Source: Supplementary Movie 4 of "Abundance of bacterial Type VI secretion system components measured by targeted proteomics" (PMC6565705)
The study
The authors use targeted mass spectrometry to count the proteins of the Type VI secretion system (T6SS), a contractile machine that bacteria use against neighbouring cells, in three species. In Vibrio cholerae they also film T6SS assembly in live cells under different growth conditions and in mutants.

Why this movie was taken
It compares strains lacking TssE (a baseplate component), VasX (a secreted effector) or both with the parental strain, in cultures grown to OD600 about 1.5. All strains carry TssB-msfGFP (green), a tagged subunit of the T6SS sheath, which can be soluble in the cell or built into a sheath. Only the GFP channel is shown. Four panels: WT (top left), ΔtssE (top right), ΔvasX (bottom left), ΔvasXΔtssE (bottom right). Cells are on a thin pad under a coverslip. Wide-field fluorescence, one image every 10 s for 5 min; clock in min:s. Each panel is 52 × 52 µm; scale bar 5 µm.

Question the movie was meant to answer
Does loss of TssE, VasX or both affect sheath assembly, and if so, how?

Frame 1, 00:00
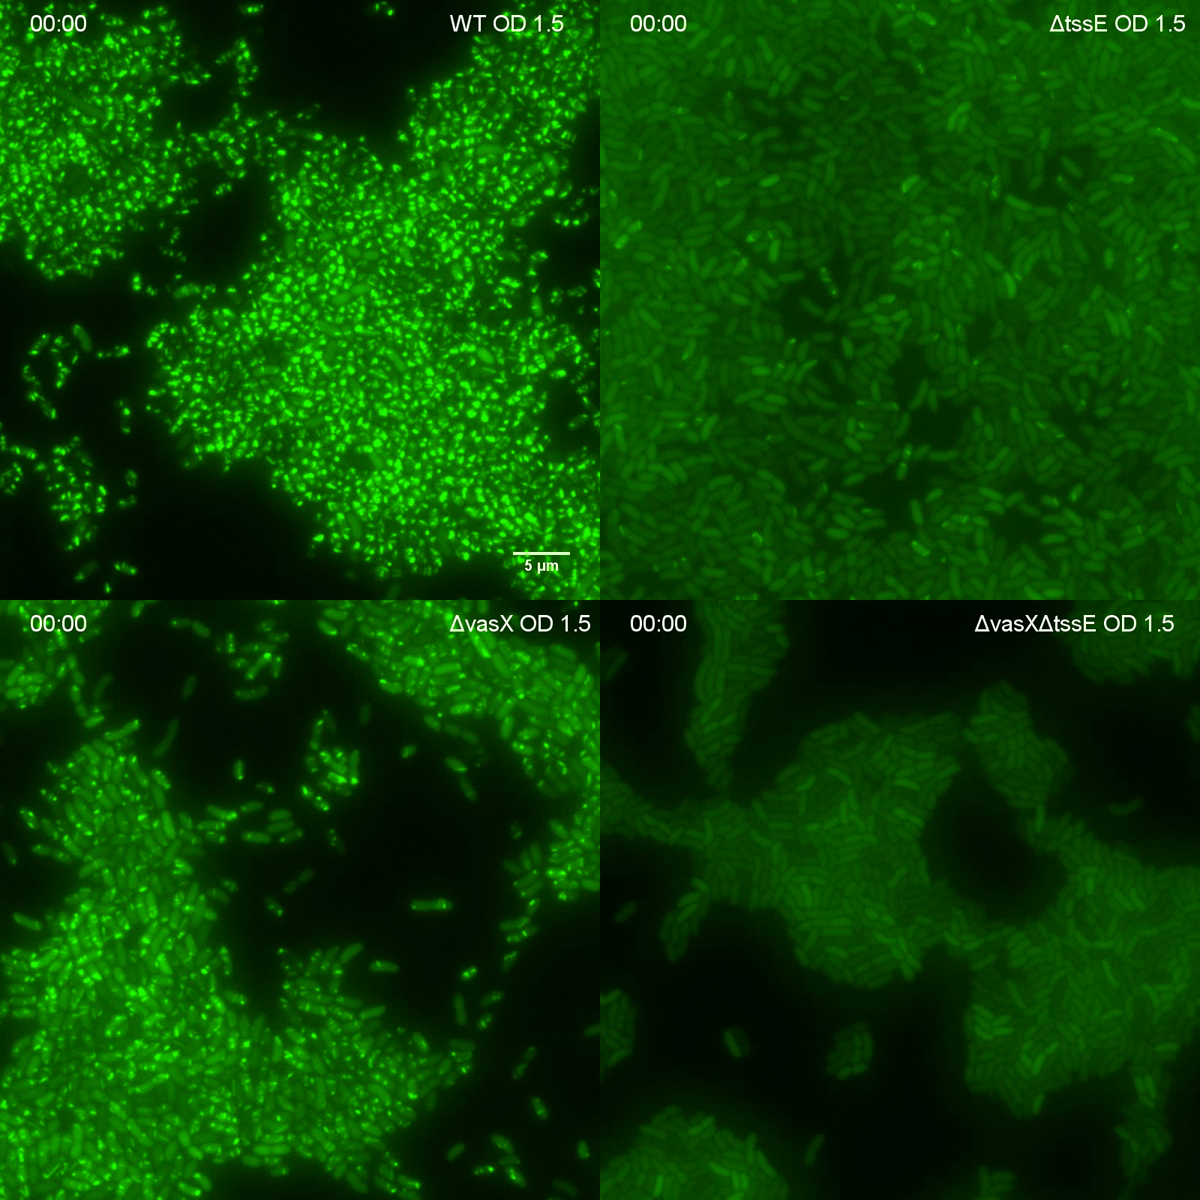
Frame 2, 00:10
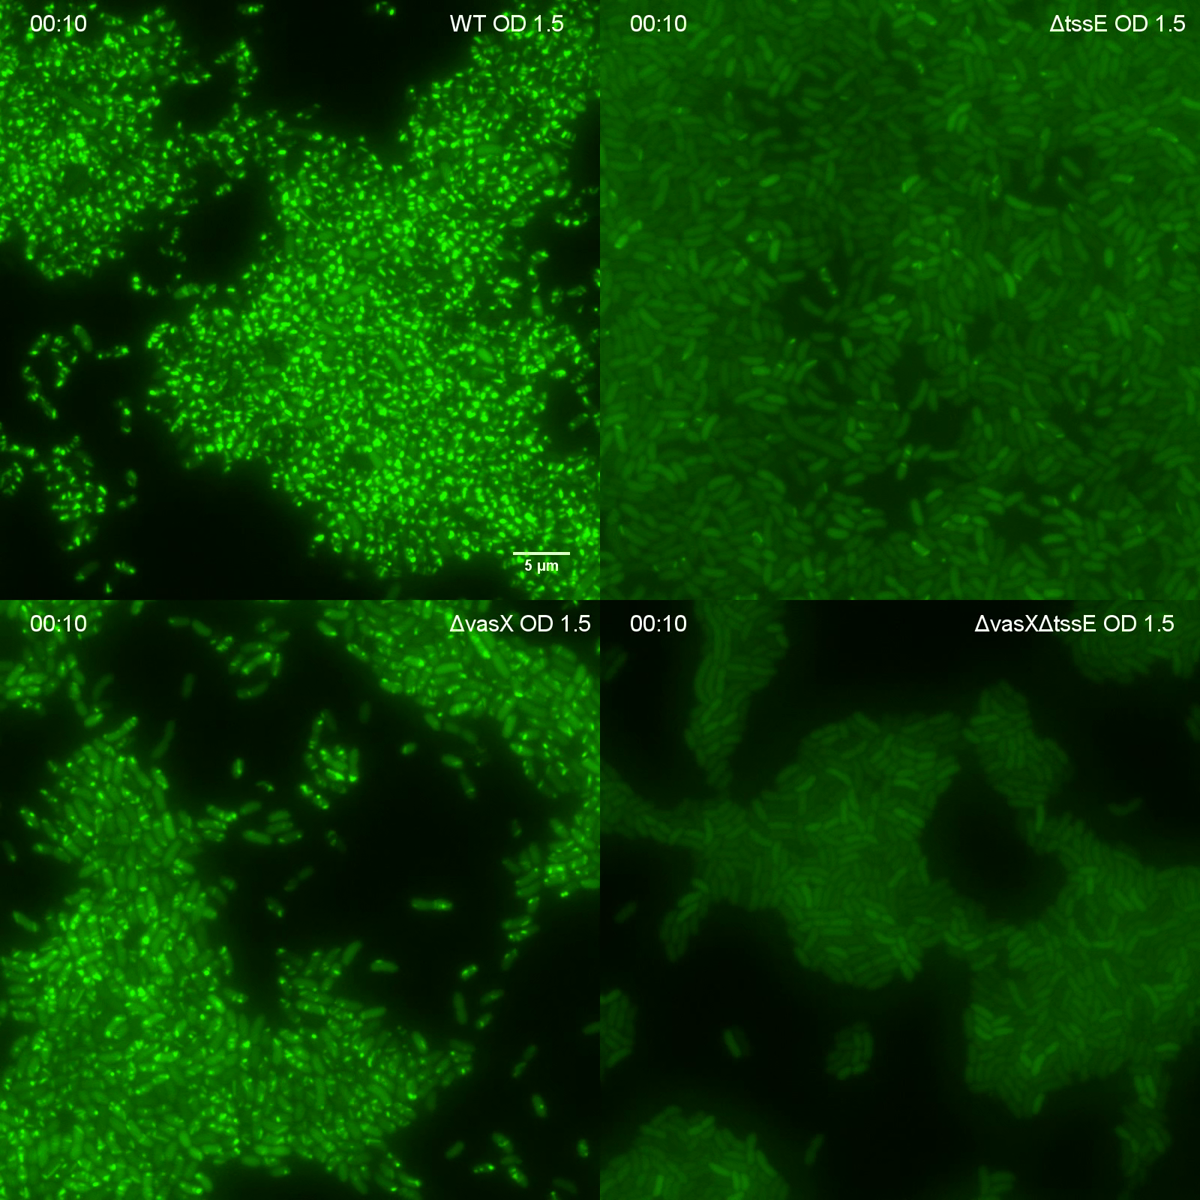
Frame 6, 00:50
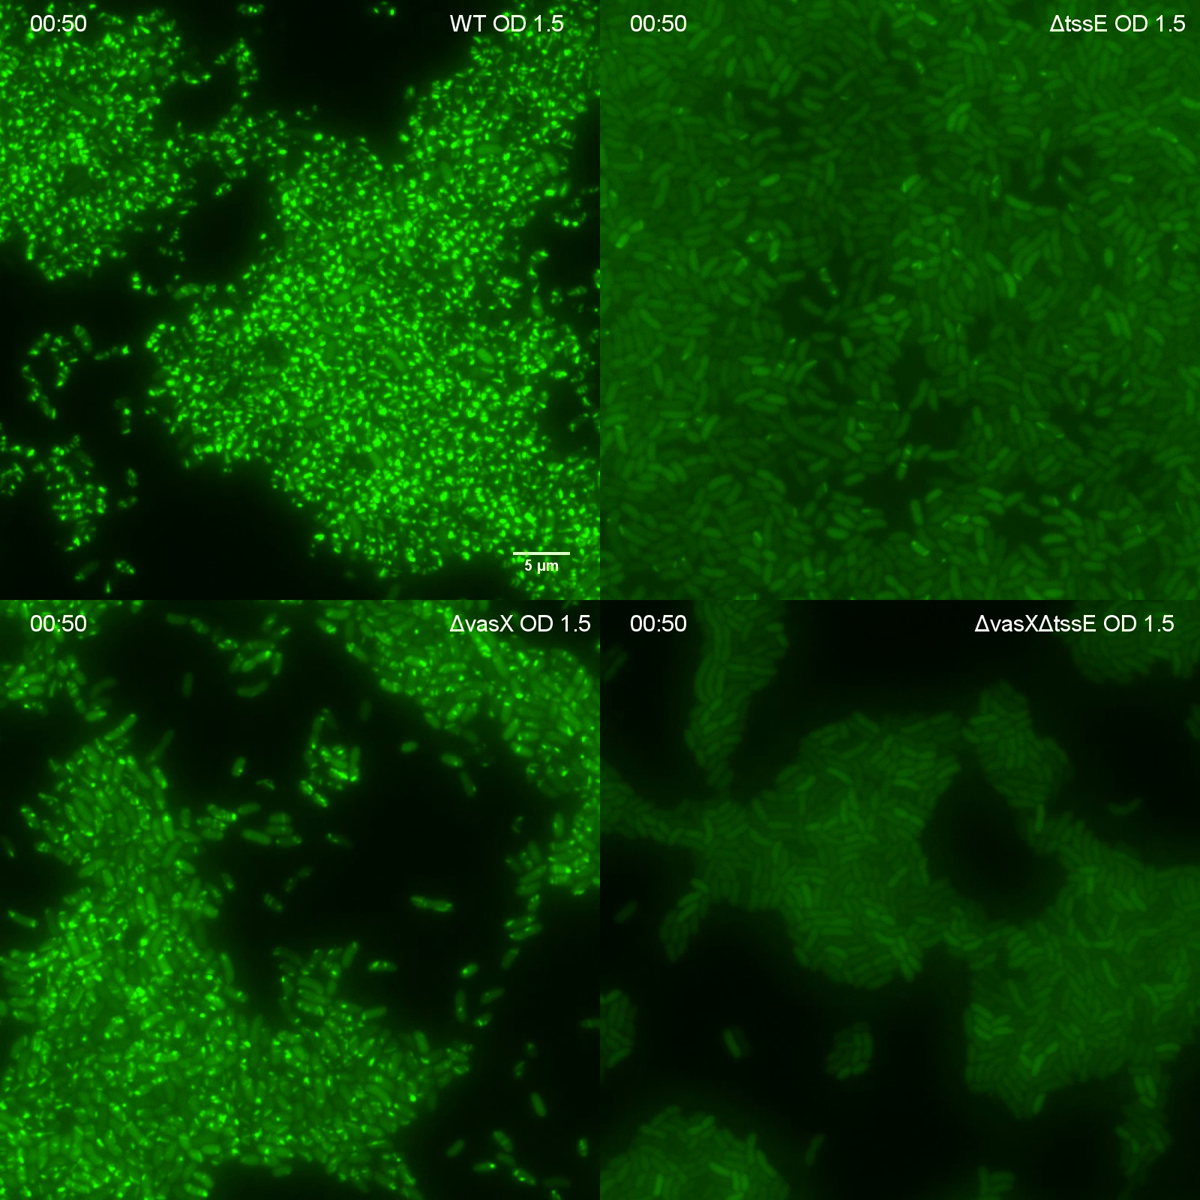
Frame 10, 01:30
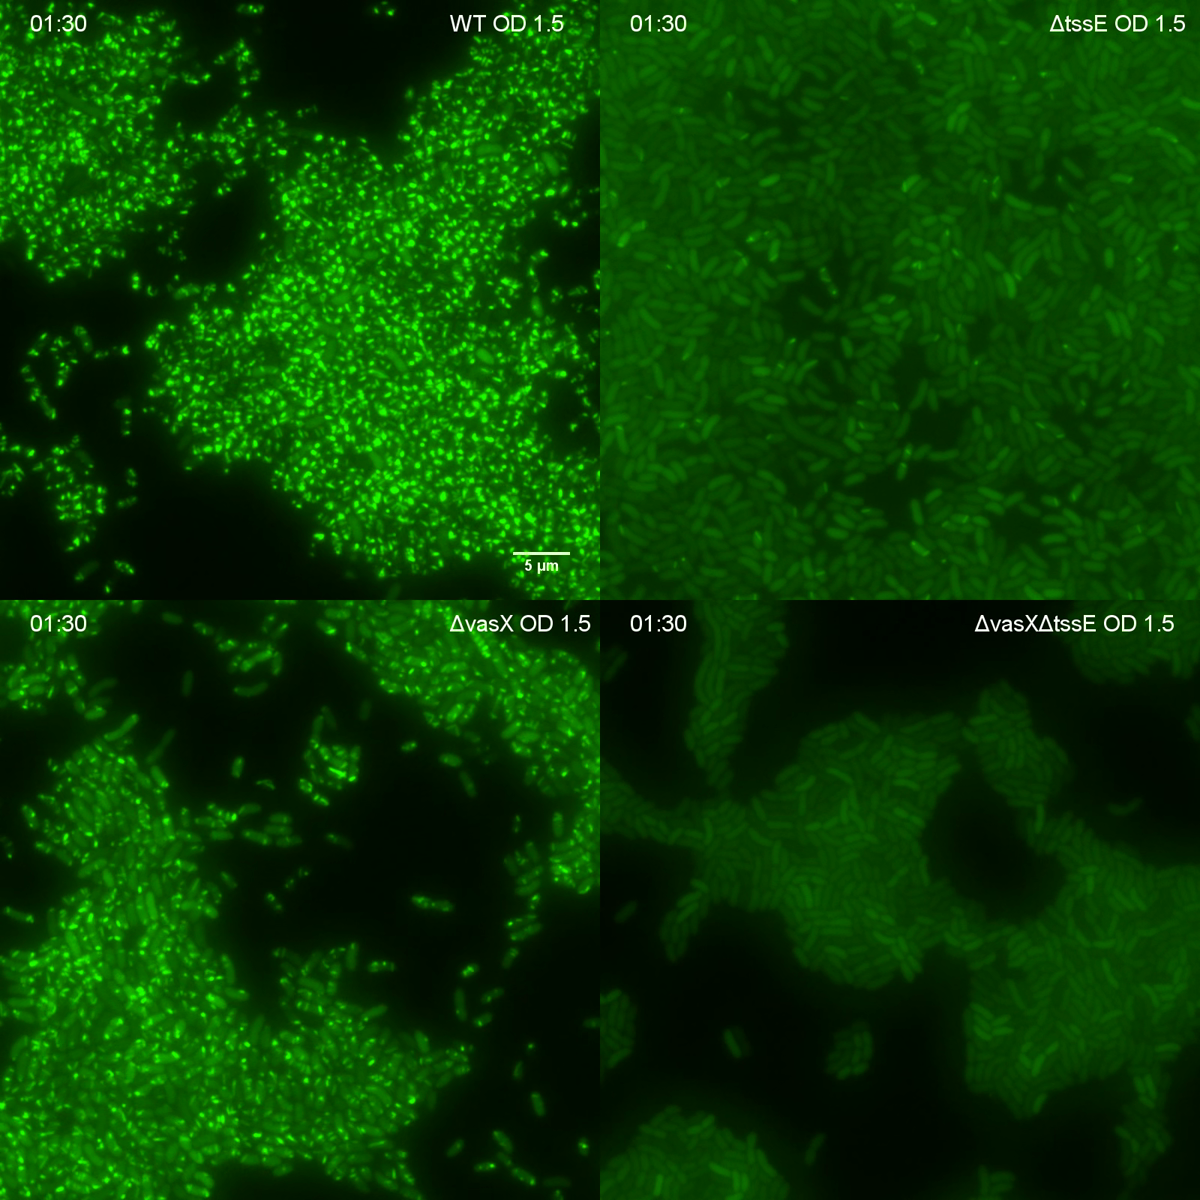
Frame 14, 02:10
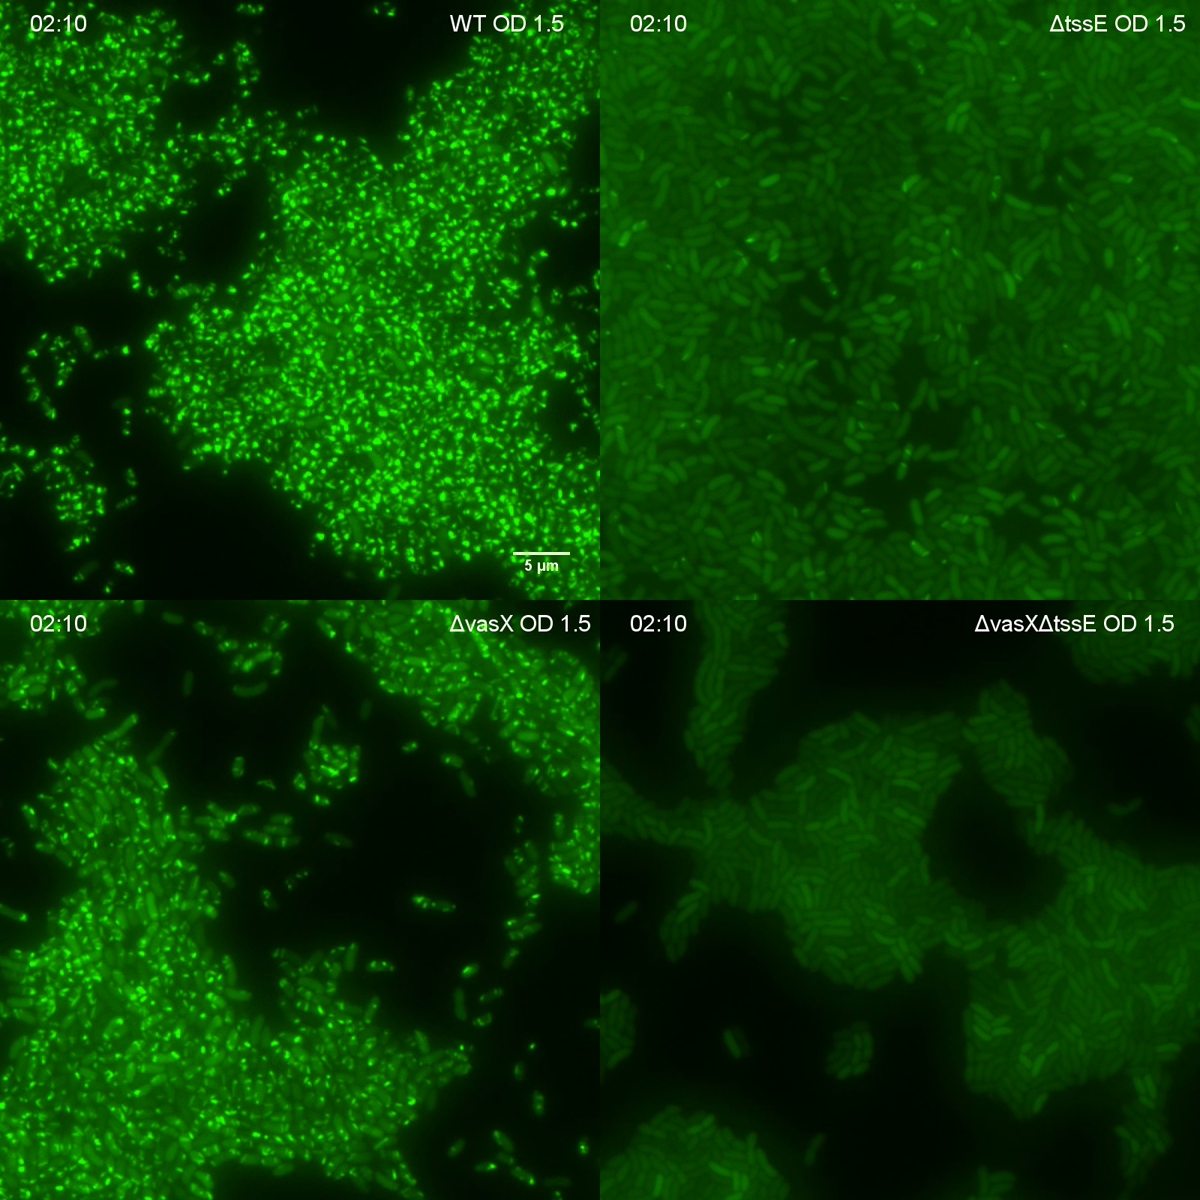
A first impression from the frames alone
Residual ΔtssE sheaths stay unchanged for minutes, then contract within one 10 s step and disassemble within about a minute. Several bars are unchanged for one to four minutes, then become compact, brighter spots at 01:00, 01:50, 02:50 and 04:00 and fade. About four fifths of the starting foci remain detectable throughout. So the rare machines built without TssE can contract and be recycled, but most wait a long time. Known: the baseplate couples initiation to firing. Inference: TssE may affect the firing trigger as well as initiation, or only unusually stable assemblies survive to be seen. Persistence in parental small groups over 40 s is only modestly lower, so the difference is not established.

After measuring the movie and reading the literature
Rare TssE-less sheaths rarely contract within five minutes
In the one film of cholera bacteria lacking only the baseplate protein TssE at this culture density, most of the few T6SS sheaths sat unchanged for nearly five minutes while some shortened and faded, and turnover was slower than in the matching parental film, though TssE has not been shown to be the direct cause.

The tests that would decide the mechanism were not run: births followed to contraction, titrated TssE, ClpV imaging, replicate fields. What follows is one field per strain.

V. cholerae lacking the baseplate protein TssE builds few sheaths. The paper counts them; this check asked how long they last. In the ΔtssE panel, with negligible drift and no saturation, most foci look the same throughout, while 17 of the 78 brightest shorten or disappear at scattered times. Nine events were measured. Three shortened clearly in one 10 s step, one in two steps, three over two or more frames, and two shortened little or not at all; six brightened. Some ΔtssE sheaths therefore contract and fade, but the first reader's one-step description fits only a minority.

Compared by one code, 5 of 43 isolated ΔtssE bars changed, against 115 of 205 WT and 113 of 133 ΔvasX bars. The code misses some ΔtssE events; the eye count, about 0.06 per minute, remains about three-fold below WT. Label-hidden scoring gave a larger contrast (11 of 14 unchanged against 1 of 14), but it disagrees with the code for WT, where 44 % stayed unchanged at 260 s, and strain could be guessed from crowding. It is not main evidence.

Movie 5 points the same way: 86 of 155 bars changed with tssE restored, 7 of 46 with only vasX. But eight of 14 scored +vasX bars were not sheaths, and three of the six real ones changed, so the true difference may be only two-fold. Movie 6 agrees, with false foci unscored. Movie 3 is undecided: two of four bars changed.

Other results speak against a specific role. TssE+ cells in late growth are as slow as ΔtssE, and the slowing starts before the reported TssE drop. Chloramphenicol slows turnover along with TssE loss, but much else changes. Only three abrupt new foci passed a strict test in ΔtssE, so the bars may be a stable remnant. With tssE restored, sparse cells were slower than crowded ones, as expected if neighbours' attacks matter; ΔvasX and WT at OD 0.6 did not show this.

So slower turnover of standing ΔtssE sheaths at OD 1.5 is likely (0.8); a direct role of TssE in firing is a guess (0.2). Fig. 5 and the text read give structures per cell and no dwell time. The nearest opened paper gives a 50 s mean extended time in WT and faster polymerisation in ΔtssE, not a ΔtssE waiting time. Another group saw no contractile assembly in ΔtssE. Vettiger and Basler 2016 could not be read.

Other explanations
1) Survivorship: initiation has almost stopped and only unusually stable sheaths remain. For: 3 abrupt new foci passed a strict test in ΔtssE against 17 losses. Against: snapshots favour long-lived sheaths in all strains, and brief new ones should appear as new foci. Test needed: births followed to contraction; not run. About 0.35, can coexist with the main reading.
2) Indirect effect of low T6SS activity (fewer hits from neighbours, or physiology). For: every low-sheath condition is slow, including TssE+ late cultures; in +tssE, sparse cells are slower than dense (0.136 vs 0.317). Against: sparse ΔvasX (0.545, n=21) and WT OD0.6 (0.667, n=21) are not slower than dense (0.46, 0.444). WT OD1.5 sparse has only n=7. About 0.3.
3) Measurement: false static foci lower rates in sheath-poor panels, and crowding, cell motion and already-contracted foci raise them in rich ones. For: ΔvasXΔtssE gave 10 static foci although it has no sheaths; 8/14 false bars in +vasX. Against: the eye count of 17 of about 65 still implies a lower rate. About 0.2 as a full explanation.
4) Non-contractile aggregates: excluded for sheaths that shorten and fade; static ones are untested. About 0.1 as a full explanation.
5) Stabler distal anchoring rather than a changed trigger: not testable.

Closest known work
Nearest opened: PMC6745524 (passages), same laboratory. WT V. cholerae sheaths stay extended 50 s on average, up to 220 s; ΔtagA sheaths do not stay extended; ΔtssE polymerises at 48 nm/s against 23, and 'about 1000 times less structures' is cited from Vettiger & Basler 2016. Left as new: slow turnover of standing ΔtssE sheaths. Its 50 s also conflicts with my WT figure (44 % of bars unchanged at 260 s), so my absolute rates should not be used as dwell times.
PMC7545191 (opened passages): no contractile sheath-tube assembly in any MC-BP mutant including ΔtssE; contradicts the contraction seen here, possibly a strain difference (inference).
PMC4604203 (opened passages): baseplate as assembly platform and, by phage analogy, contraction trigger; no ΔtssE waiting time found.
PMC5813253 (opened passages): TssE in the baseplate of non-contractile sheaths.
PMC5511345 (opened passages): WT contraction to about half length.
PMC5797969 (search abstract only): sheath mutations block contraction.
Not readable: Vettiger & Basler 2016 (not found in search); PMC3527127 (not in the open collection). Prior mention cannot be ruled out.

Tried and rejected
Local-maximum survival without isolation: chance re-occupancy about 0.5 in WT. Patch correlation without isolation: contaminated by neighbours. Label-hidden eye scores: harsher than the code on crowded crops (WT 1/14 unchanged against 44 %), so not used as main evidence. Movie 5 +vasX: 8 of 14 scored bars were not sheaths. ΔvgrG3ΔtssE: mostly not bars. Use of Movie 1 as TssE dosage: rejected, because slowing precedes the reported TssE drop and is not monotonic. Frame 29 to 30 is 20 s.

